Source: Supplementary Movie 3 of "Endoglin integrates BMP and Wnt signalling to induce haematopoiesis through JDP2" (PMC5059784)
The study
The authors ask how endoglin (Eng), a cell-surface co-receptor, and BMP and Wnt signalling act in the choice between blood and heart fates in early mesoderm. They use mouse embryonic stem cells with GFP in the Brachyury (Bry) locus, which marks early mesoderm, grown as embryoid bodies.

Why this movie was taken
It belongs to a set of three testing the cardiac potential of different cell fractions. Bry-GFP+ cells from day 3 embryoid bodies were sorted by Eng (E) and Flk-1 (F), reaggregated for 24 h, then plated as a monolayer for 5 days. The printed label "E-F-" means cells negative for both Eng and Flk-1. The caption says they were plated on OP9 stromal cells, with the Wnt inhibitor IWR-1 or its vehicle DMSO; the methods mention gelatinized plates. The text suggests IWR-1 here, but the label does not say. Single panel, apparently transmitted light; no fluorescent marker is described for the movie. No clock or scale bar is visible in the supplied frames; frame interval and scale are not given.

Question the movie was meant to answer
Is there any spontaneous contraction in this culture, and if so, where and how regular is it?

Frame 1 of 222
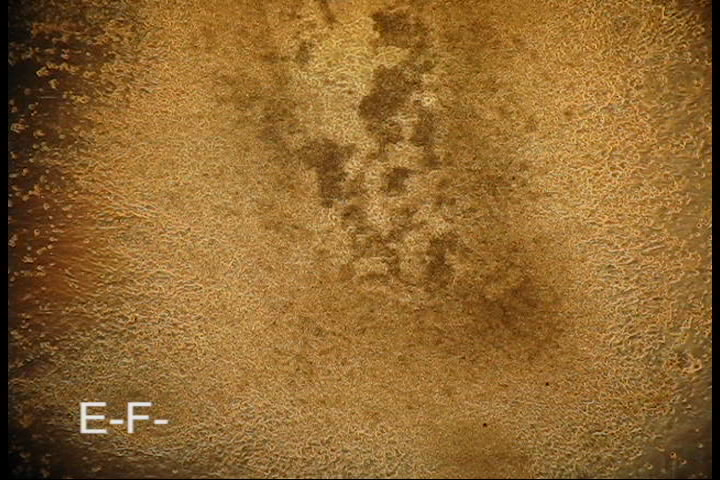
This culture descends from Brachyury-expressing early mesoderm that carried neither Eng nor Flk-1 when sorted at day 3, and the movie asks whether any of it became working heart muscle. In other embryonic stem cell cultures, cardiac progenitors commonly pass through a Flk-1+ stage, and blocking Wnt after mesoderm forms favours the cardiac fate; IWR-1 does this by stabilising Axin, which promotes β-catenin destruction. Double-negative cells could therefore be poor cardiac precursors, or less mature mesoderm that acquires Flk-1 later. Beating is a stringent readout: cardiomyocytes need sarcomeres, spontaneous pacemaking and calcium release, and gap junctions to pull together as a patch.

After reaggregation and about five days of plating, the cells form a dense, nearly continuous layer. Dark, irregular masses in the middle are probably piled-up cells left from the aggregates, where light passes poorly. Toward one side, cells or fibres run in parallel streaks, suggesting spreading or tension, while small rounded bodies at that margin may be loosely attached or dying cells. Neither alignment nor thickness identifies muscle, since stroma, if OP9 is present, and fibroblast-like cells look similar. One still cannot show contraction; that needs repeated, reversible displacement of the tissue in later frames.

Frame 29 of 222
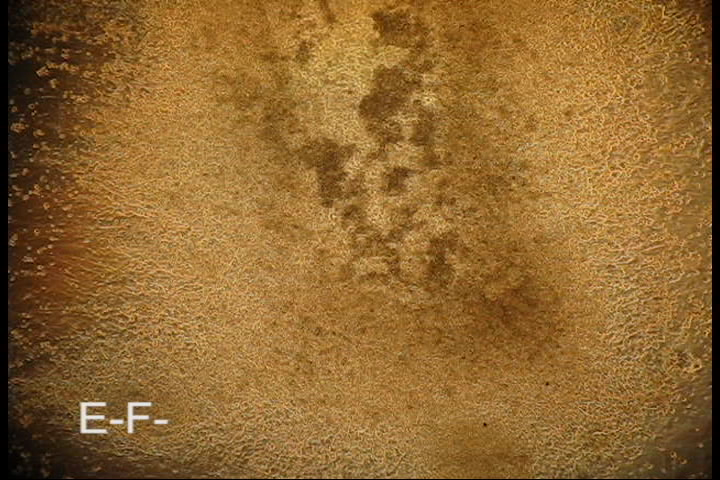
A small patch of the E-F- culture probably contracts and relaxes once in this interval. In the thin, smooth sheet just beyond the tapered end of the central masses, cells on opposite flanks move toward a shared focus from about frame 5, are closest near frame 10 and are back by about frame 18. The shortening is tiny: the flanks approach by only about half a percent of their separation, which the eye would miss. The thick masses and the streaked margin take no part. The whole field also drifts by a similar small amount, but uniformly, as a moving stage or camera would make it; only this patch converges.

Convergence followed by release is what coupled muscle does when a calcium transient shortens its sarcomeres and then ends, and anchorage to the surrounding sheet would keep the pull small and local. One event cannot show rhythm, and brief tension in non-muscle cells is not excluded, so the test is whether the same cells do this again.

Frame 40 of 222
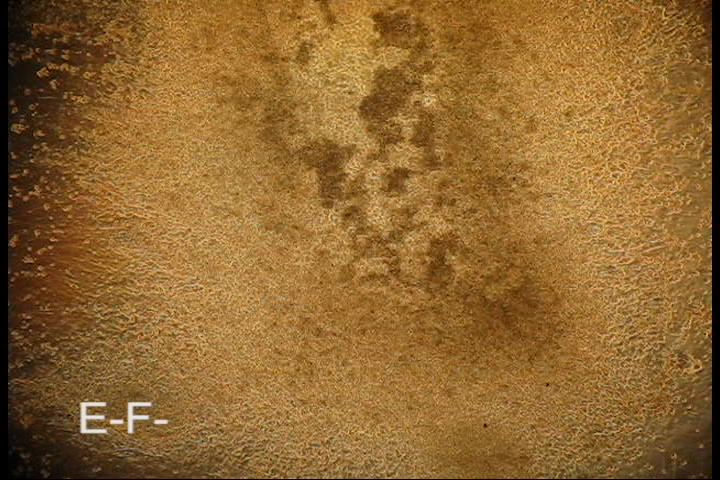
The patch beyond the tapered end of the masses rests through this interval. Its flanks keep their separation, with no pull toward the focus that shortened near frame 10, and no other part of the sheet converges. The whole field slides together between about frames 35 and 38; masses, streaked cells and rounded bodies shift equally, so this is movement of the stage or camera and not tissue shortening.

The rest is informative. Sustained actomyosin tension would have held the patch shortened or tightened it gradually, whereas full release followed by stillness is closer to a twitch, in which calcium is cleared and the sarcomeres let go. If these are cardiomyocytes, they are now between spontaneous firings. A single contraction so far still leaves regularity open.

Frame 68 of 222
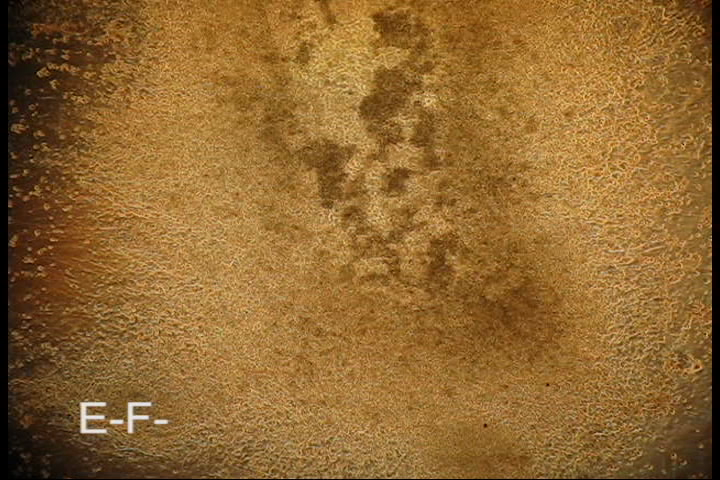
The same patch contracts a second time. From about frame 50 the cells around the focus beyond the tapered end of the masses draw inward again, reach their shortest near frame 57 and are released by about frame 65. The pattern of pull matches the first event, with flanks converging on the same place by about half a percent of their separation, and the field as a whole is steady, so stage movement does not explain it. The pull reaches across roughly a third of the field's width and fades before the streaked margin.

Repetition in the same cells after a clear rest, 46-47 frames after the first contraction, makes a spontaneously paced muscle patch the likeliest reading. Cells this far apart shortening together suggests electrical coupling, though a small active core could also tow passive neighbours. The rest of the sheet shows no contraction and no crawling, so this is a local focus in a mostly non-beating culture.

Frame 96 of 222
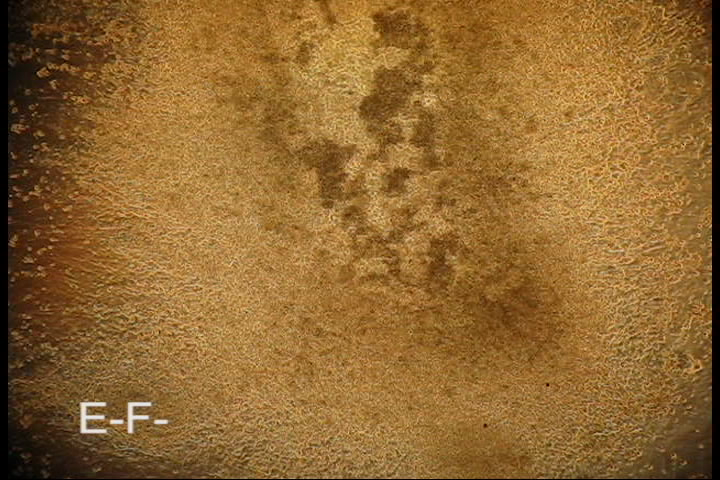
The beating patch rests between contractions. After the second shortening its flanks settle back to their resting separation and stay there to frame 96, with no convergence on the focus and no slow tightening. The masses and the streaked margin also stay still, so no second centre is active in this interval.

The pause is longer than the contraction itself: the cells spend about 15 frames shortening and releasing and more than 30 at rest. This division is what spontaneous pacing would give, with membrane voltage drifting toward threshold during the quiet phase before the next calcium transient. Persistent tension in fibroblast-like or stromal cells would not be expected to switch off so completely between pulls. Tension balanced by adhesion to the substrate may still be present in the rest of the layer, but nothing here reports it.

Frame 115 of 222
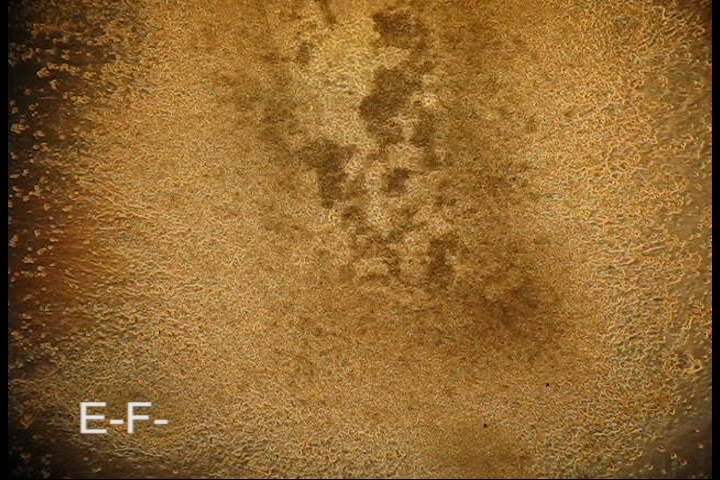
The patch beats a third time, close to when a regular pacemaker would be expected to fire. Its flanks begin to converge on the same focus at about frame 100, are closest near frame 106 and are almost fully released by frame 114. The pull has the same direction and place as before, while the masses and the streaked margin stay put. The field is otherwise steady.

The third contraction follows the second by about 49 frames, compared with 46-47 for the previous gap, so the rhythm is slow but nearly even. If the movie runs at ordinary video rate, which is a guess, this is one beat every 1.6-2 seconds, or 30-38 per minute, near the roughly 40 per minute reported for day 8 mouse stem cell cardiomyocytes (PMC10814988). Shortening lasts about ten frames at half height, 0.3-0.4 seconds at that rate, which suits a cardiac twitch better than slow smooth-muscle tone. The cell type is still inferred from behaviour.

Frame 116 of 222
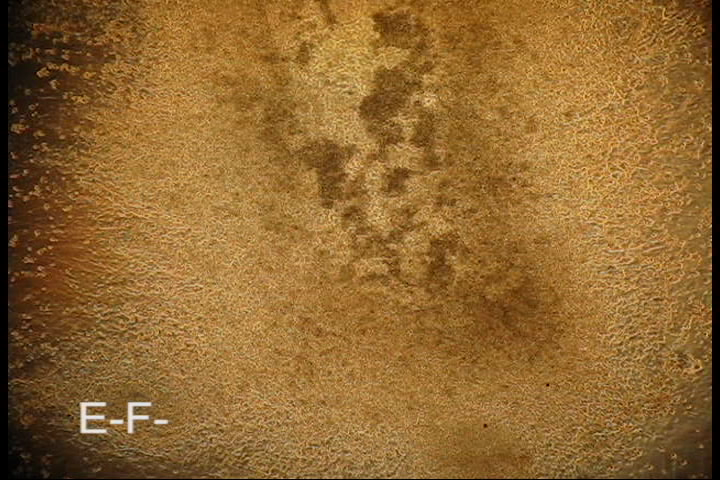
The patch is at the very end of its third relaxation. Across this single frame step its cells are already back at about their resting positions, and the change between the two frames is no larger than the ordinary flicker of the sheet. No new pull starts at the focus, and the masses and streaked cells stay in register.

Release has therefore taken about as long as shortening did, roughly eight to ten frames each. In heart muscle, release depends on calcium being pumped back into stores and out of the cell, while the stretched surroundings pull the patch open again. One step says nothing more about the rhythm.

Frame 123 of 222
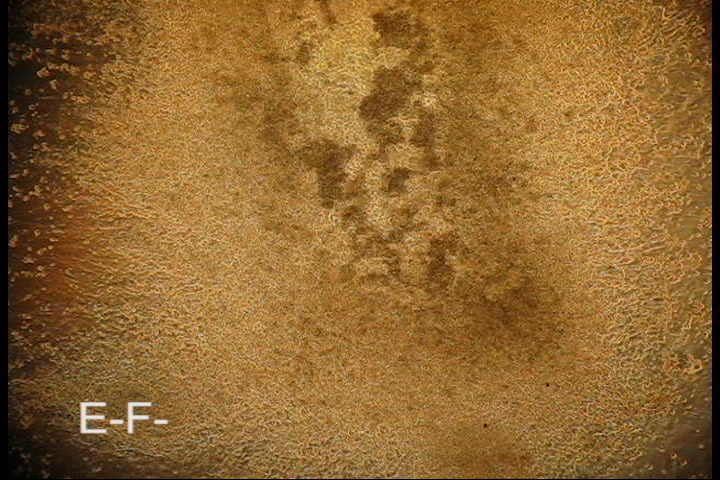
The patch settles after its third contraction and does not fire again. Over these seven steps the flank facing the streaked margin, having recoiled very slightly past its resting place, creeps back, while the opposite flank finishes returning a little later. The shift is only a small fraction of the beat and fades by about frame 123; the masses and streaked cells do not move.

Such a recoil is probably elastic: once the muscle lets go, the stretched sheet around it pulls the tissue back and slightly beyond before the layer finds its balance. It suggests that the contracting cells are mechanically tied to their neighbours and not twitching in isolation. No beat is expected this soon if the gaps of 46-49 frames hold, so the quiet fits the rhythm.

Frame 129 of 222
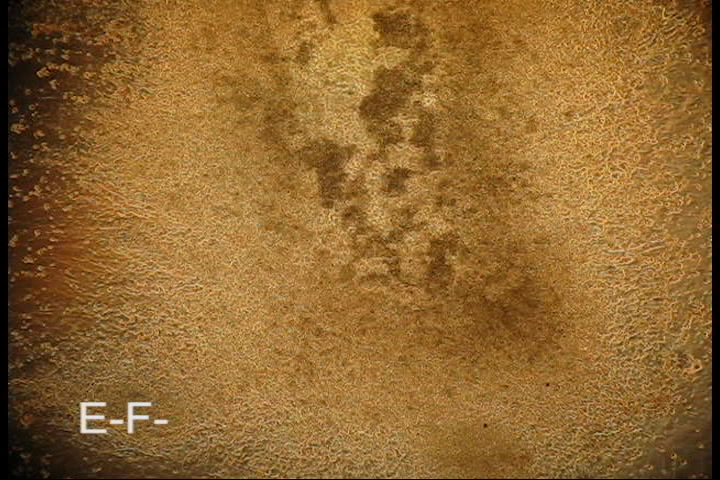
The patch is at rest. Over these six steps its flanks keep their separation and nothing converges on the focus beyond the tapered end of the masses; the masses and the streaked margin are equally still.

It is now a little over twenty frames since the third contraction peaked, about halfway through the cycle set by the earlier gaps. The stillness is therefore the expected quiet phase and no sign that beating has stopped. If the cells are cardiomyocytes, they would be recovering excitability and drifting toward the next firing, but membrane voltage and calcium are not reported here.

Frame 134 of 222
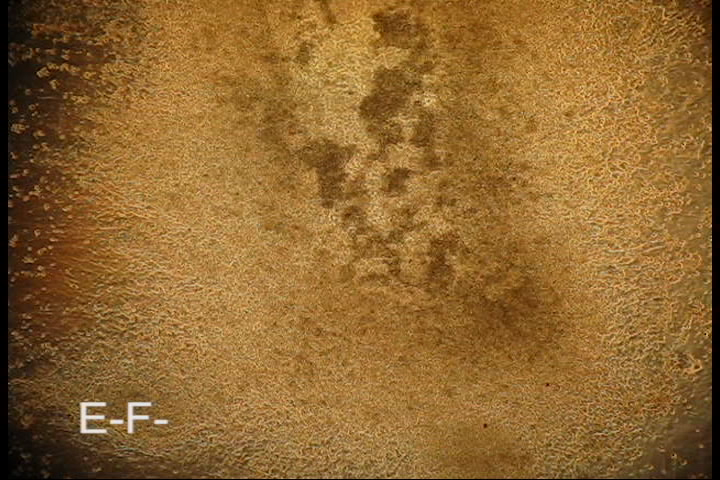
The patch continues to rest, with its flanks at their usual separation and no pull at the focus over these five steps. The central masses and the streaked cells also hold their places, so no faster centre is beating elsewhere in view between the patch's contractions.

That matters for how pacing is organised. If several independent pacemaking groups were present, their contractions would probably fall at different times and fill these gaps. So far all the resolvable shortening belongs to one focus, which suggests one small active region, or coupled cells obeying a single pacemaker. Isolated cells twitching too weakly to move the sheet would still be missed.

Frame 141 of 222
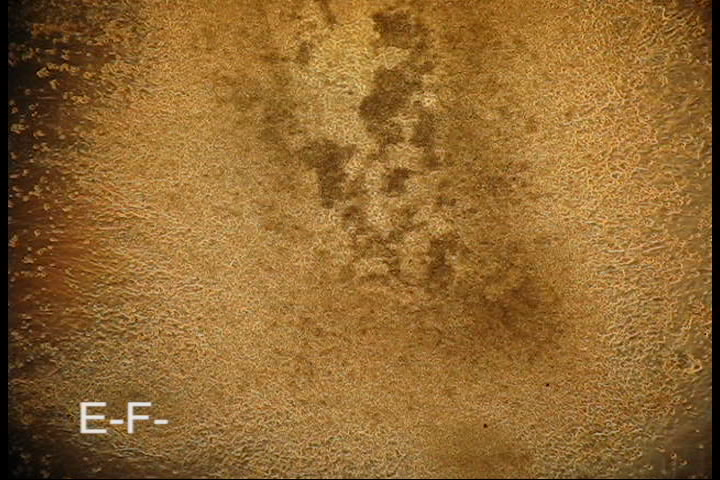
The patch remains relaxed over these seven steps; its flanks and the cells at the focus stay at their resting positions, and the rest of the sheet is still.

Some 35 frames have passed since the third contraction peaked, so the next is not yet due if the gaps of 46-49 frames hold. A longer wait would mean an irregular or failing pacemaker, an earlier shortening a hurried one; so far neither has happened. The resting positions also match those before the third beat, so the cells have not been left progressively shortened. The patch behaves as muscle that releases fully, not as a layer slowly gathering itself inward.

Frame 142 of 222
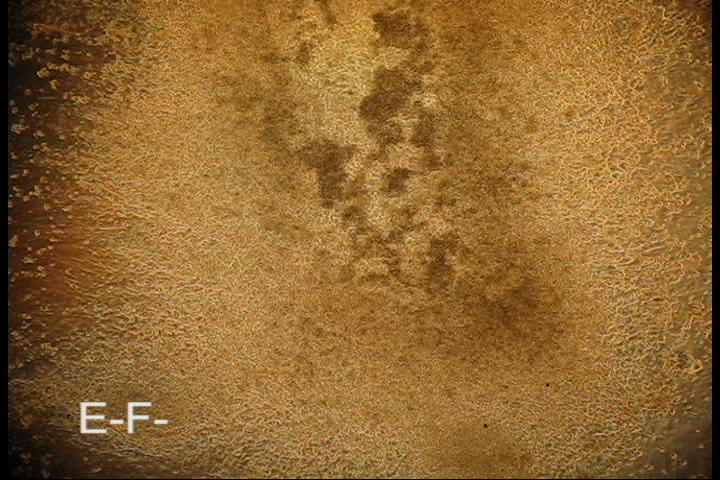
The patch does not contract across this single step. Its flanks stay at their resting separation, and the sheet changes no more than in its ordinary flicker.

The cells are late in the quiet phase that follows the third beat, so stillness is what their rhythm predicts. One step cannot say whether the next contraction will come on time.

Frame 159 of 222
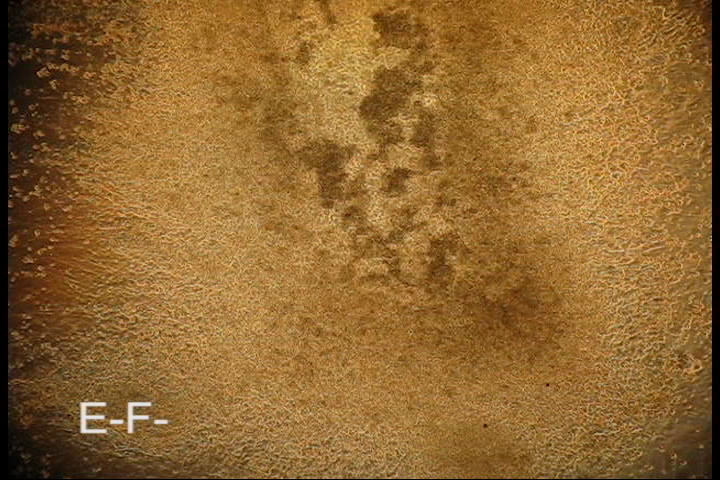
The patch fires a fourth time. After resting to about frame 148, its flanks draw toward the same focus, are closest near frame 156 and by frame 159 have begun to separate. The convergence repeats the earlier pattern, while the masses and the streaked margin are not drawn in. A small jolt moves the whole field together near frame 152, but everything shifts equally, so it adds nothing to the local shortening.

This beat follows the third by about 50 frames, after gaps of 46-47 and 49. Such even spacing argues for a self-paced source and against random tugging by migrating or dividing cells. The strength has not faded either, so each firing probably recruits the same group of cells. The focus lies in the smooth sheet, not in the thick masses: in this culture, piled-up cells do not mark the working muscle.

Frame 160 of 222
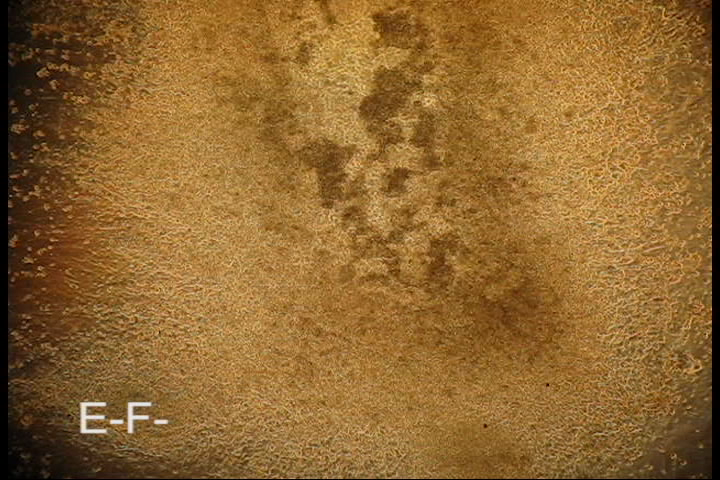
The patch is still shortened, just past the peak of its fourth beat. Its flanks remain drawn toward the focus by roughly three quarters of the full contraction, and this single step changes that too little to resolve. The streaked margin and the masses are not involved.

The cells are therefore early in relaxation. A rounded peak with gradual release, not a sudden jump and return, is what is expected when calcium is removed over several frames and many coupled cells let go together.

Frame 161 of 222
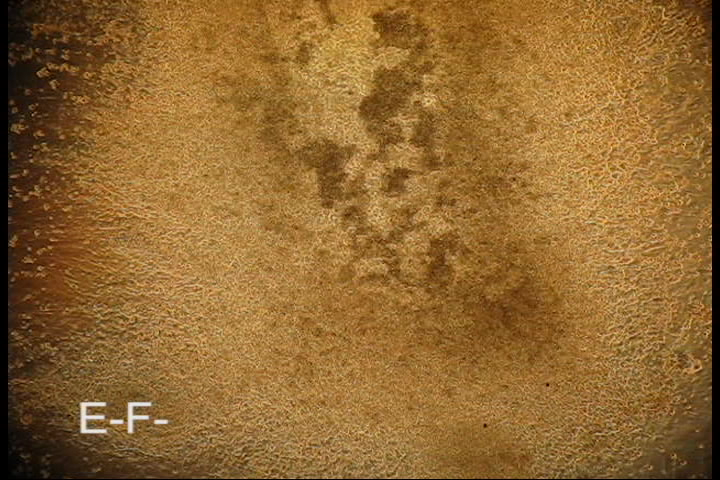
The patch relaxes further from its fourth contraction. Across this step its flanks move apart again, from roughly three quarters to about half of the full shortening. Cells on both sides of the focus retreat outward, along the same lines by which they came in.

Reversal along the same path suggests that the tissue is elastically anchored: as the sarcomeres let go, the stretched sheet and substrate attachments draw each flank back to its own place. Cells crawling or sliding past each other would not return so exactly.

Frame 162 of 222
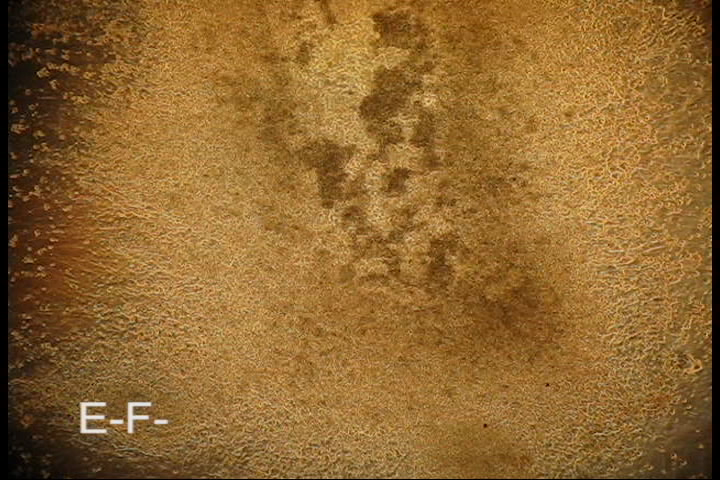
The patch continues to relax. Its flanks have moved apart to rather less than half of the full shortening, six frames after the peak near frame 156. The streaked cells and the masses hold still.

At this pace the release will have taken about as long as the shortening. If the movie runs near video rate, still a guess, the cells are letting go over about a quarter to a third of a second, which suits calcium being pumped back into stores in cardiac cells. No calcium signal is recorded, so the mechanism is inferred.

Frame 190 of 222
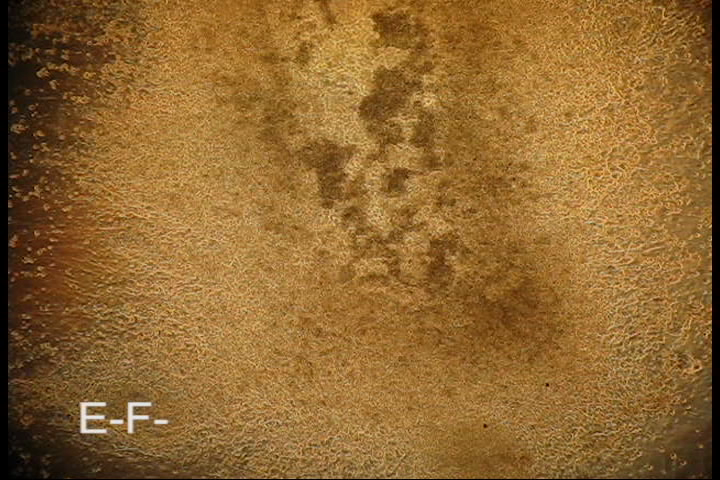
The patch finishes its fourth relaxation and rests. Its flanks are released by about frame 165, again recoil very slightly past their resting places, and then keep their separation to frame 190. No second focus appears, and the masses and the streaked margin stay passive.

Four contractions have now been followed by full release and a long pause, so the patch does not run into tetanus-like sustained shortening. In cardiac cells a long action potential and refractory period normally prevent that, whereas skeletal muscle can fuse its twitches; the pattern therefore favours heart muscle, although a slowly paced skeletal twitch would look similar. With gaps of 46-50 frames, the next beat is not yet due.

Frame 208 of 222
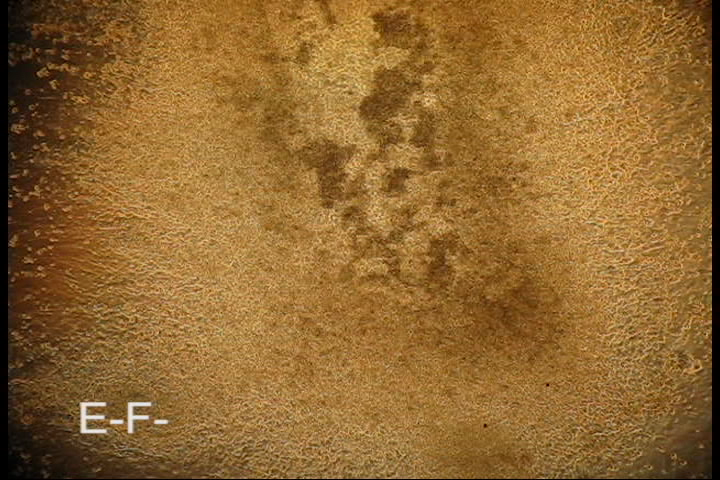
The patch contracts a fifth time, again when its rhythm predicts. Its flanks start toward the focus at about frame 197, are closest near frame 204 and by frame 208 have opened by about a third. The whole field sways slightly during part of this interval, but equally everywhere; the convergence on one place stands out from it.

The gap from the fourth beat is about 48 frames. The four gaps, 46-50 frames, vary by only about three percent, so the pacing is regular. At a guessed video rate this is 31-37 beats per minute. The same cells shorten each time by about half a percent, so the patch is reliable but weak, as would be expected if few cells contract or if many passive neighbours and the substrate resist them.

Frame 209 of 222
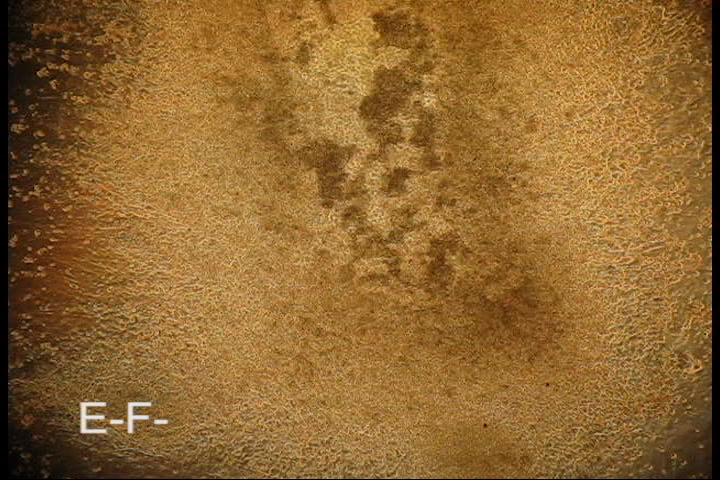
The patch is relaxing from its fifth beat. Its flanks are still drawn inward by more than half of the full contraction, and this single step is only a small part of the release. The masses and streaked margin do not follow.

The decline is in line with the relaxation seen after the fourth beat, so the cells appear to clear calcium, or otherwise switch off tension, at a similar pace each time. One step adds nothing to the rhythm.

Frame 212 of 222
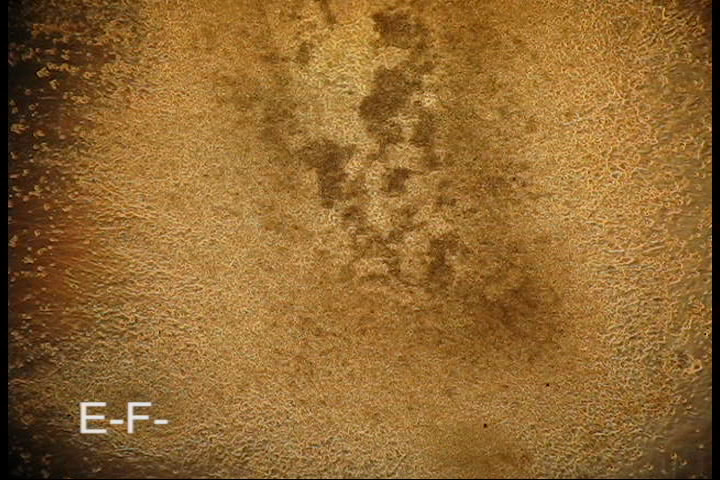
The patch goes on releasing its fifth contraction. Over these three steps its flanks move apart from more than half to about a quarter of the full shortening, each returning along its earlier path, while the streaked margin and the masses stay still.

This is the slower tail of the beat. As in the earlier cycles, elastic neighbours are probably drawing the relaxing cells back into place. The return confirms that the displacement at frames 208 and 209 was a reversible contraction and no lasting shift of the sheet.

